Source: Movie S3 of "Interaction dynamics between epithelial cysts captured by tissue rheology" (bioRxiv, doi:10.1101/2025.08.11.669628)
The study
The authors grow cysts, fluid-filled lumens each enclosed by an epithelial monolayer, from MDCK (dog kidney) cells in Matrigel. They follow pairs of neighbouring cysts and measure the mechanical properties of single cysts, comparing wild-type cells with E-cadherin knock-out cells.

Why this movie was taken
It is an example of the micropipette test used to find the critical pressure difference, from which monolayer tension is calculated. A single wild-type cyst, day 4 after seeding, is held against a passivated glass micropipette, which enters from the left, and suction is applied with a pressure controller. The image is greyscale, widefield transmitted light (20x air objective), with no fluorescent marker shown. One panel; 106 frames. The printed clock is in mm:ss and runs from 00:00 to 05:15, so about 3 s per frame if evenly spaced. Scale bar 20 µm. The applied pressure is not printed in the frames.

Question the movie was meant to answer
How does the cyst respond at the pipette opening under suction, does its outline change, and if so when and where?

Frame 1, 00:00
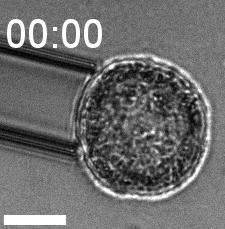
An MDCK cyst is a closed shell of polarised kidney epithelial cells around a fluid lumen. The cells' apical faces normally point inward and their basal faces outward. Ion transport draws water into the lumen while tight junctions limit leakage, and laser-drainage experiments on MDCK cysts put the lumen about 65 Pa above the outside (PMC12238380). The wall resists through actomyosin contractility, carried from cell to cell by E-cadherin junctions, so its tension can balance that pressure much as Laplace's law describes. Other work finds that MDCK lumens can also be shaped without pressure (PMC8460836), so how far pressure stretches this wall is not known here.

Suction adds an outward load to one patch of this wall. The patch should bulge until its curvature balances the load. Once it forms a hemisphere as wide as the pipette bore, it can curve no more tightly, and further suction should draw the tissue in. That critical pressure, with the pipette and cyst radii, gives the monolayer tension.

Here the cyst is intact and nearly round, about 45 µm across, as expected for a wall under fairly even tension. It is seated on a bore about 22 µm wide, and the cap inside is only about 3 µm deep, close to the cyst's own curvature. The wall is therefore barely deformed, well below the hemisphere. Cell borders and the lumen cannot be resolved, because the overlying and underlying cells blur together in transmitted light.

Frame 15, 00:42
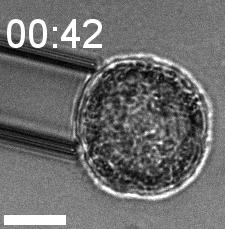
The cyst holds its shape over these 42 seconds. The patch of wall in the pipette mouth keeps the same shallow, roughly 3 µm cap, its contact with the glass rim does not slip, and the free outline stays round with the same slight irregularities. The forces on the patch therefore look balanced: wall tension offsets lumen pressure plus whatever suction is applied.

The lack of inward creep is informative. Cortical actin and myosin in epithelial cells typically turn over within tens of seconds, so a patch loaded beyond what its tension could carry would probably have begun to advance. Since the applied pressure is not shown, the wall could be resisting rising suction or simply resting under a small, constant hold.

Inside the outline, the fine granular texture rearranges while the boundary stays put. This probably reflects organelles and vesicles moving within living cells, though slight focus drift could contribute.

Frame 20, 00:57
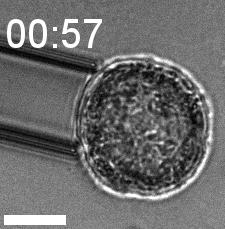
The cyst still holds its mechanical balance. Over these 15 seconds the wall patch in the pipette mouth keeps its shallow cap, with no steady advance into the bore, and the tissue stays seated at both rim contacts. Whatever the suction is now, it remains below what would draw the monolayer in.

The rest of the shell is just as steady. Its free outline neither shrinks nor flattens appreciably, so there is no sign of the lumen losing much fluid or of cells pulling apart. This fits an epithelium whose junctions are still sealing the lumen and passing tension from cell to cell, although the junctions themselves cannot be seen here.

Only the granular texture within the cells keeps shifting, and it does so cumulatively: neighbouring frames are nearly alike, while frames further apart differ more. That fits slow, continuing movement of organelles or of the cells themselves, more than frame-to-frame focus flicker. It goes on without any change in the loaded patch, so it need not be a response to load.

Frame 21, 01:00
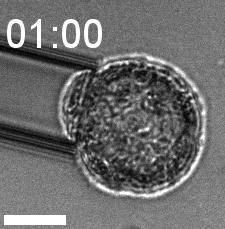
The wall patch has yielded to a larger load: within one frame step, about 3 s, it bulges into the bore, deepening from roughly 3 to 8 µm and curving more tightly. The controller probably stepped up the suction, although the pressure is not shown. The bore's radius is about 11 µm, so the cap is still short of a hemisphere and the critical pressure has probably not been reached.

Such a fast response suggests mainly passive stretching and bending of the tensed monolayer, with cell contents and lumen fluid displaced into the bulge. Actomyosin remodelling or cell rearrangement would probably take longer.

The rest of the cyst takes part: it shifts about 2 µm toward the pipette, carrying its internal texture with it, and its width across the pipette axis falls by about 0.5 µm, roughly 1%, in the same step. That narrowing removes about 3% of the body's volume, close to what the bulge needs, so contents have probably moved into the bore and no fluid loss need be invoked. The free outline stays round, the wall folds sharply around the rim, and there is no visible rupture.

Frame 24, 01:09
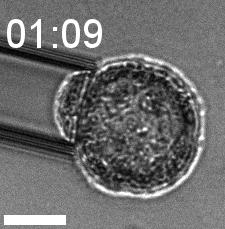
The aspirated monolayer keeps creeping into the bore, but much more slowly than in the first jump: the cap gains about 1.5 µm over 9 s, most of it early, and now reaches roughly 9 µm. This decelerating advance adds a viscous part to the elastic response. Probably cytoplasm and cortex flow, and the wall stretches further, until tension and curvature rebalance the load. Cortical turnover could begin to contribute on this timescale, although a slow rise in the unprinted suction would look similar.

The cap is nearing the 11 µm bore radius, and its flank begins to run along the glass near the upper rim. The patch is thus close to, but apparently still short of, the hemisphere that marks the critical pressure.

Outside the pipette, the shell stays round and barely shifts, so the deformation remains mostly local. The continuous outline and slowing advance suggest that the monolayer still carries the load as an intact sheet.

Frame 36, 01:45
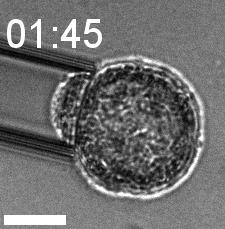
The aspirated patch keeps creeping into the bore, ever more slowly. It gains about 0.5 µm by 01:33 and another 0.3–0.4 µm by 01:45, to a little over 10 µm deep, as the rate falls from about 1.5 to under 1 µm per minute. One decelerating advance needs only a constant load: the fast stretch of 01:00 is followed by slow viscous yielding as cytoplasm and cortex flow. A slow rise in the unprinted suction cannot be excluded. The cap is now close to the 11 µm hemisphere but still short of it.

The cap's basal surface also loses its smooth arc, with a blunt shoulder persisting from about 01:21 and a diffuse, uneven leading edge. Individual cells probably bulge unequally under load, or the surface has tilted out of focus; no detachment or rupture is visible.

Outside the pipette, the shell stays round and its width changes by only about 0.2 µm, so the lumen has probably lost little fluid.

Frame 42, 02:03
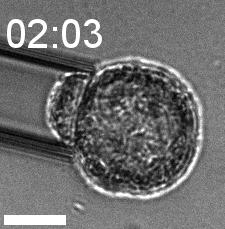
The monolayer takes a second quick step into the bore after its creep had almost run out. The aspirated patch barely moves from 01:45 to 02:00, so tension and load were nearly balanced again. By 02:03 it has advanced about 1.5 µm, to roughly 11–12 µm deep. As at 01:00, a jump within one 3 s frame step after a plateau suggests another suction increment met by passive stretching. Sudden yielding of the cortex or junctions at constant load is also possible, since the pressure is not printed.

The cap's depth now roughly matches the bore radius, so the wall is at or very near the hemisphere that defines the critical pressure. If no wall has slid in past the rim, the patch's arc is now about 1.5 times as long as at the start, so its tension includes a large elastic stretch. More of its flank lies along the upper glass, although the blunt shoulder keeps it from being a perfect hemisphere.

The rest of the shell follows by about 0.5 µm, with internal texture shifting, yet stays round and continuous. It still seems to act as a sealed, load-bearing epithelium.

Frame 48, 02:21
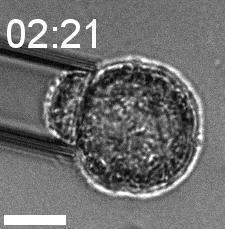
The monolayer creeps on past the second step, fast at first and then slowing. The aspirated patch gains about 1 µm over 18 s, allowing for a small pipette drift, and reaches roughly 13 µm deep, beyond the bore radius. This repeats the response to the first step: a quick stretch followed by decelerating viscous yielding under what may be a constant load, though a slight rise in suction is possible. The wall is at or slightly past the hemisphere. It is not sucked in abruptly, but it has not stopped either, so which side of the critical pressure it is on cannot yet be read from its motion.

The cap's basal surface also changes. From about 02:09, a persistent row of bright beads develops along its upper shoulder. These could be small blebs, where membrane lifts from the cortex, vesicles close beneath the surface, or uneven bulging and folding of the cells; a focus change could accentuate them.

The rest of the shell stays round and similar in size. A small notch sharpens on the far side, perhaps a groove between cells, but the outline remains continuous, giving no sign of rupture or lumen collapse.

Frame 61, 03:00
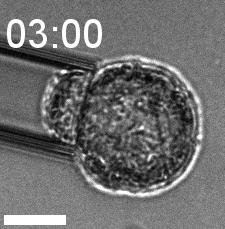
The monolayer keeps yielding as slow, decelerating creep. The aspirated patch advances about 0.75 µm in 39 s, to nearly 14 µm deep, with roughly two thirds of the gain before 02:42; the rate falls from about 1.4 to about 0.7 µm per minute. The depth exceeds the 11 µm bore radius, and more of its flank lies along the upper glass, so the wall is at or slightly past the hemisphere. Slow speed does not show that the load is below critical: cell aggregates drawn in above their critical pressure stretch elastically and then flow slowly without reaching a plateau (PMC10045894). Here cortical and junctional viscosity, cell rearrangement and wall friction could all set the pace.

The beads on the cap's shoulder lose their separateness and become a broader, diffuse band. Blebs merging or retracting could do this, as could a tilting or defocused basal surface.

Outside the pipette, the shell keeps nearly the same size and a continuous outline, so the lumen still appears sealed.

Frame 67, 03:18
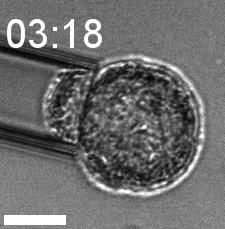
The monolayer still creeps into the bore, now very slowly. Measured from the glass rim, the cap deepens by about 0.2 µm in 18 s, roughly 0.6 µm per minute, to about 14 µm. Pipette and cyst also drift together, mostly between 03:03 and 03:09, and that is not a tissue response. The deceleration since 02:03 has nearly run out, leaving a slow advance. It could be viscous flow just above the critical load, or the last of the creep under a load the wall will finally hold, perhaps helped by friction against the glass; 18 s is too short to tell.

The cap's basal surface looks more even at 03:18, where its upper shoulder joins a more continuous flank along the glass. Faint beads can still be made out there, and this frame is slightly soft, so flattening of the swellings cannot be claimed.

The free shell stays round, continuous and similar in size, with no sign of lumen collapse.

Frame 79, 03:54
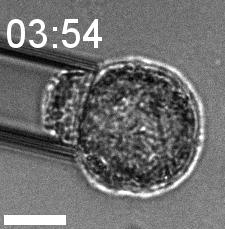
The monolayer has settled into a slow, steady advance. Over 36 s the aspirated patch gains about 0.3–0.4 µm relative to the rim, reaching about 14 µm deep, at much the same 0.6–0.7 µm per minute as before, while pipette and cyst drift slightly together. The wall carries most of the load, but a rate that no longer falls looks more like viscous flow than a complete balance. A patch deeper than the bore radius has passed the hemisphere criterion, and slow entry is what a stiff, viscous epithelium would show there; a slow rise in suction or sliding along the glass could contribute.

The cap's front looks blunter, and bright beads come and go along its basal surface, standing out again on the upper shoulder by 03:54. Small reversible blebs or unevenly bulging cells could explain this, but focus changes could too.

The free shell keeps its continuous outline and nearly the same size, giving no sign of lumen leakage or cell separation.

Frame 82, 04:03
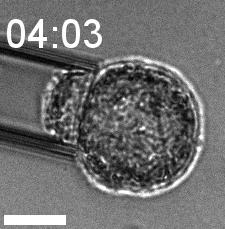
The monolayer hardly moves over these 9 s: the aspirated patch stays about 14 µm deep relative to the rim. At the slow pace of the past minute, in which it crept in by roughly 0.6 µm, only about 0.1 µm would be expected here, so this is no evidence of a full stop. Wall tension, probably with some help from friction on the glass, carries nearly all the load.

The activity is at the basal surface of the cap. On its upper shoulder, the compact beads spread into paler, rounder swellings, and the darker cell contents now lie further behind the surface. This fits small blebs filling with clear fluid where membrane has come away from the cortex, which suction would favour. Vesicles near the surface, uneven bulging of cells or a slight focus change remain possible.

On the far side of the shell, the small groove becomes sharper, probably marking a boundary between neighbouring cells. The shell neither shrinks appreciably nor caves in there, so nothing indicates that the junctions have opened or the lumen has leaked.

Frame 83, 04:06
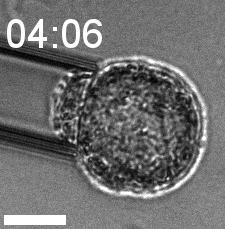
The monolayer recoils: within one 3 s frame step the aspirated patch withdraws about 3 µm, from roughly 14 to 11 µm deep, while the glass rim stays put. This is the first clear reversal, and it ends the slow inward creep. The controller has probably lowered or begun to release the suction, so stored tension in the stretched wall pulls the patch back. An active actomyosin contraction is possible, but such an abrupt recoil more likely follows a drop in load.

The far side of the shell moves about 1 µm away from the pipette, and the body widens by about 0.3 µm across the pipette axis, as expected if tissue and lumen fluid return from the bore to the main body. The centre of the cap falls back further than its contact with the upper glass, so the front is flatter. Its pale swellings persist and travel back with it, so any blebs have not yet resorbed.

The patch remains far deeper than its original 3 µm. Either some suction remains, or the creep left a slowly recovering, viscous deformation. The outline is still continuous, which argues against rupture as the cause.

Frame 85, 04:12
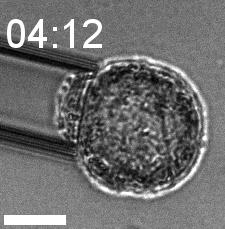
The aspirated monolayer keeps retracting, but more slowly. The cap withdraws about 1.5 µm over 6 s, in two steps of which the second is the smaller, and is now about 9 µm deep against an almost unmoving rim. The pattern mirrors the loading response: a fast, probably elastic recoil, then slower movement limited by viscous cytoplasm and cortex. Suction still being lowered could look similar. Continued withdrawal supports reduced load, with wall tension now pulling the patch back below the hemisphere.

Most of the cap retreats evenly, while its contact with the upper glass slides back somewhat less, by about 1 µm. Friction with the wall may hold the edge back, and incomplete recovery of the stretched cells could contribute.

The shoulder swellings survive and travel with the tissue; one now shows as a round body with a dark core and bright rim. If they are blebs, the cortex beneath has not yet pulled them in, and a vesicle inside a cell would look much the same. The shell remains round and continuous, as expected for an epithelium that has not ruptured.

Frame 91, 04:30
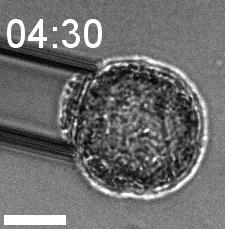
The aspirated monolayer is still relaxing out of the bore, but the recoil is running down. The cap loses just over 1 µm over 18 s against a nearly steady rim, leaving it about 8 µm deep; the preceding 6 s brought more than that. This slowing fits wall tension working against viscous drag from cytoplasm and cortex, though a gradual fall in suction is also possible. The cap is now about as deep as just after the first jump at 01:00, still more than twice its starting depth, so some suction probably remains or the stretched cells have not yet recovered.

The cap's outline withdraws fairly evenly, the upper shoulder about as far as the middle; only its bright contact beside the upper glass lags, by roughly half, which could reflect friction there. The shoulder swellings crowd closer together and the basal surface becomes a more even arc, perhaps as slack membrane is gathered in, but they have not disappeared. The body has regained about 0.5 µm of its width across the pipette axis and its outline is continuous, so the lumen still appears sealed.

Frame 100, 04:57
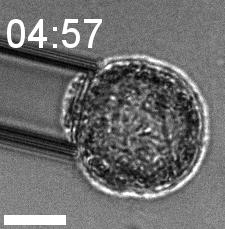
The aspirated monolayer is still relaxing, now only slowly: the cap withdraws about 0.9 µm over 27 s relative to the rim, at roughly half the rate of the previous interval, and is now roughly 7 µm deep. The elastic recoil appears largely spent, leaving a viscous tail. Cortical turnover has had time to reset part of the stretched wall's resting shape, which may explain why it has not returned to its original 3 µm. A small remaining suction would look the same.

Middle and upper shoulder retreat by nearly equal amounts, so little friction on the glass is now evident, and the basal surface keeps an even arc, as expected when tension is evenly spread across the sheet. The shoulder swellings persist as small rounded bodies with dark cores. If they are blebs, the cortex has still not drawn them in; stable vesicles or cell contours near the surface are an equally good reading.

The free shell stays round and continuous, with no sign of lumen loss.

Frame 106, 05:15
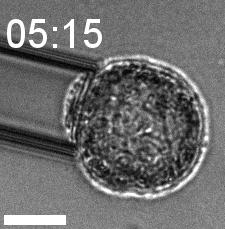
The aspirated monolayer is still easing out of the bore, more slowly again. Over these 18 s the cap withdraws by about 0.3 µm relative to the rim, roughly 1 µm per minute and half the previous rate, leaving it 6–7 µm deep, about twice its starting depth. Wall tension and the remaining load are therefore approaching balance. A small holding suction probably remains, but cortical remodelling or incomplete viscous recovery could also keep the patch bulged; without a pressure trace these cannot be separated.

The cap's basal surface keeps its smooth overall arc, while small swellings persist on the upper shoulder. If these are blebs, the cortex has not fully retrieved them.

On the far side, a small groove becomes clearer from about 05:06, probably at a cell boundary or a local fold coming into focus. The shell there does not cave in. The cyst ends the test apparently sealed but not quite as it began: besides the bulge, its body is about 1 µm, or 2%, narrower across the pipette axis than at the start and slightly longer along it, so some of its contents still sit in the pipette mouth.

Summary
An MDCK cyst is a fluid-filled epithelial shell. Lumen pressure, about 65 Pa in MDCK cysts (PMC12238380), is thought to stretch its wall, and actomyosin tension, passed between cells through E-cadherin junctions, resists it. Suction adds a local outward load that the wall balances by curving into the pipette. None of these molecules or pressures was visible here; I infer them from wall shape.

The wall held a shallow cap, about 3 µm deep, until 00:57. At 01:00 it jumped to 8 µm within one frame, then crept ever more slowly to about 10 µm by 01:45. A second step at 02:03 brought it to 11–12 µm, matching the bore radius. It crept to nearly 14 µm by 03:00 and continued at only about 0.6 µm per minute until 04:03. At 04:06 it recoiled by about 3 µm, then relaxed ever more slowly to 6–7 µm by 05:15. Fast steps followed by decelerating creep in both directions suggest a viscoelastic sheet. The rest of the shell stayed continuous. It moved about 2 µm toward the pipette and narrowed by 3–4% during aspiration, then partly recovered, as expected if contents moved into the bore and back.

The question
The movie answers clearly how, when and where the outline changes, but only partly gives the critical condition. The wall deforms mainly at the pipette mouth: it bulges at 01:00, steps in again at 02:03, is deepest at 04:03, and recoils from 04:06, remaining deformed at 05:15. The free outline stays smooth and nearly round, with only slight narrowing. The cap reaches roughly hemispherical depth at 02:03, so the critical pressure was probably reached or slightly passed then. By geometry, the patch's arc is by then about 1.5 times its starting length if no wall slid past the rim, close to the stretch at which the study says it determined tension. Without a pressure trace, neither the critical pressure nor monolayer tension can be obtained, and suction changes cannot be separated from tissue responses.

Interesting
1. Beyond the hemisphere the wall neither rushes in nor stops; it creeps at about 0.6 µm per minute. The study's Movie S4, which opens on the same cyst, shows a much deeper entry, to 14 µm within one 10 s frame and about 24 µm after 7 minutes, and its late creep is also only about 0.5–1 µm per minute. Slow entry therefore does not show that the load is below critical. Hold known pressures on either side of threshold for several minutes, varying passivation and myosin activity (blebbistatin).

2. Beads and pale swellings appear on the cap's basal surface from about 02:09, and some persist after recoil as round bodies with dark cores. They could be blebs, meaning the membrane detaches from the cortex before the sheet fails, or vesicles near the surface. I am only moderately confident, because focus affects them. Image membrane and F-actin markers together by confocal.

3. The cap ends about twice its starting depth. In Movie S4 the same cyst starts with a similar cap, about 6.4 µm deep, which stays unchanged for 70 s, so the bulge looks like a stable state and not only a slow viscous tail. Remaining suction or a reset resting shape, by cortical remodelling or cell rearrangement, could each explain it. Log pressure, return it to its starting value, and follow recovery with labelled junctions and myosin, comparing wild-type and E-cadherin knock-out cysts after short and long holds.

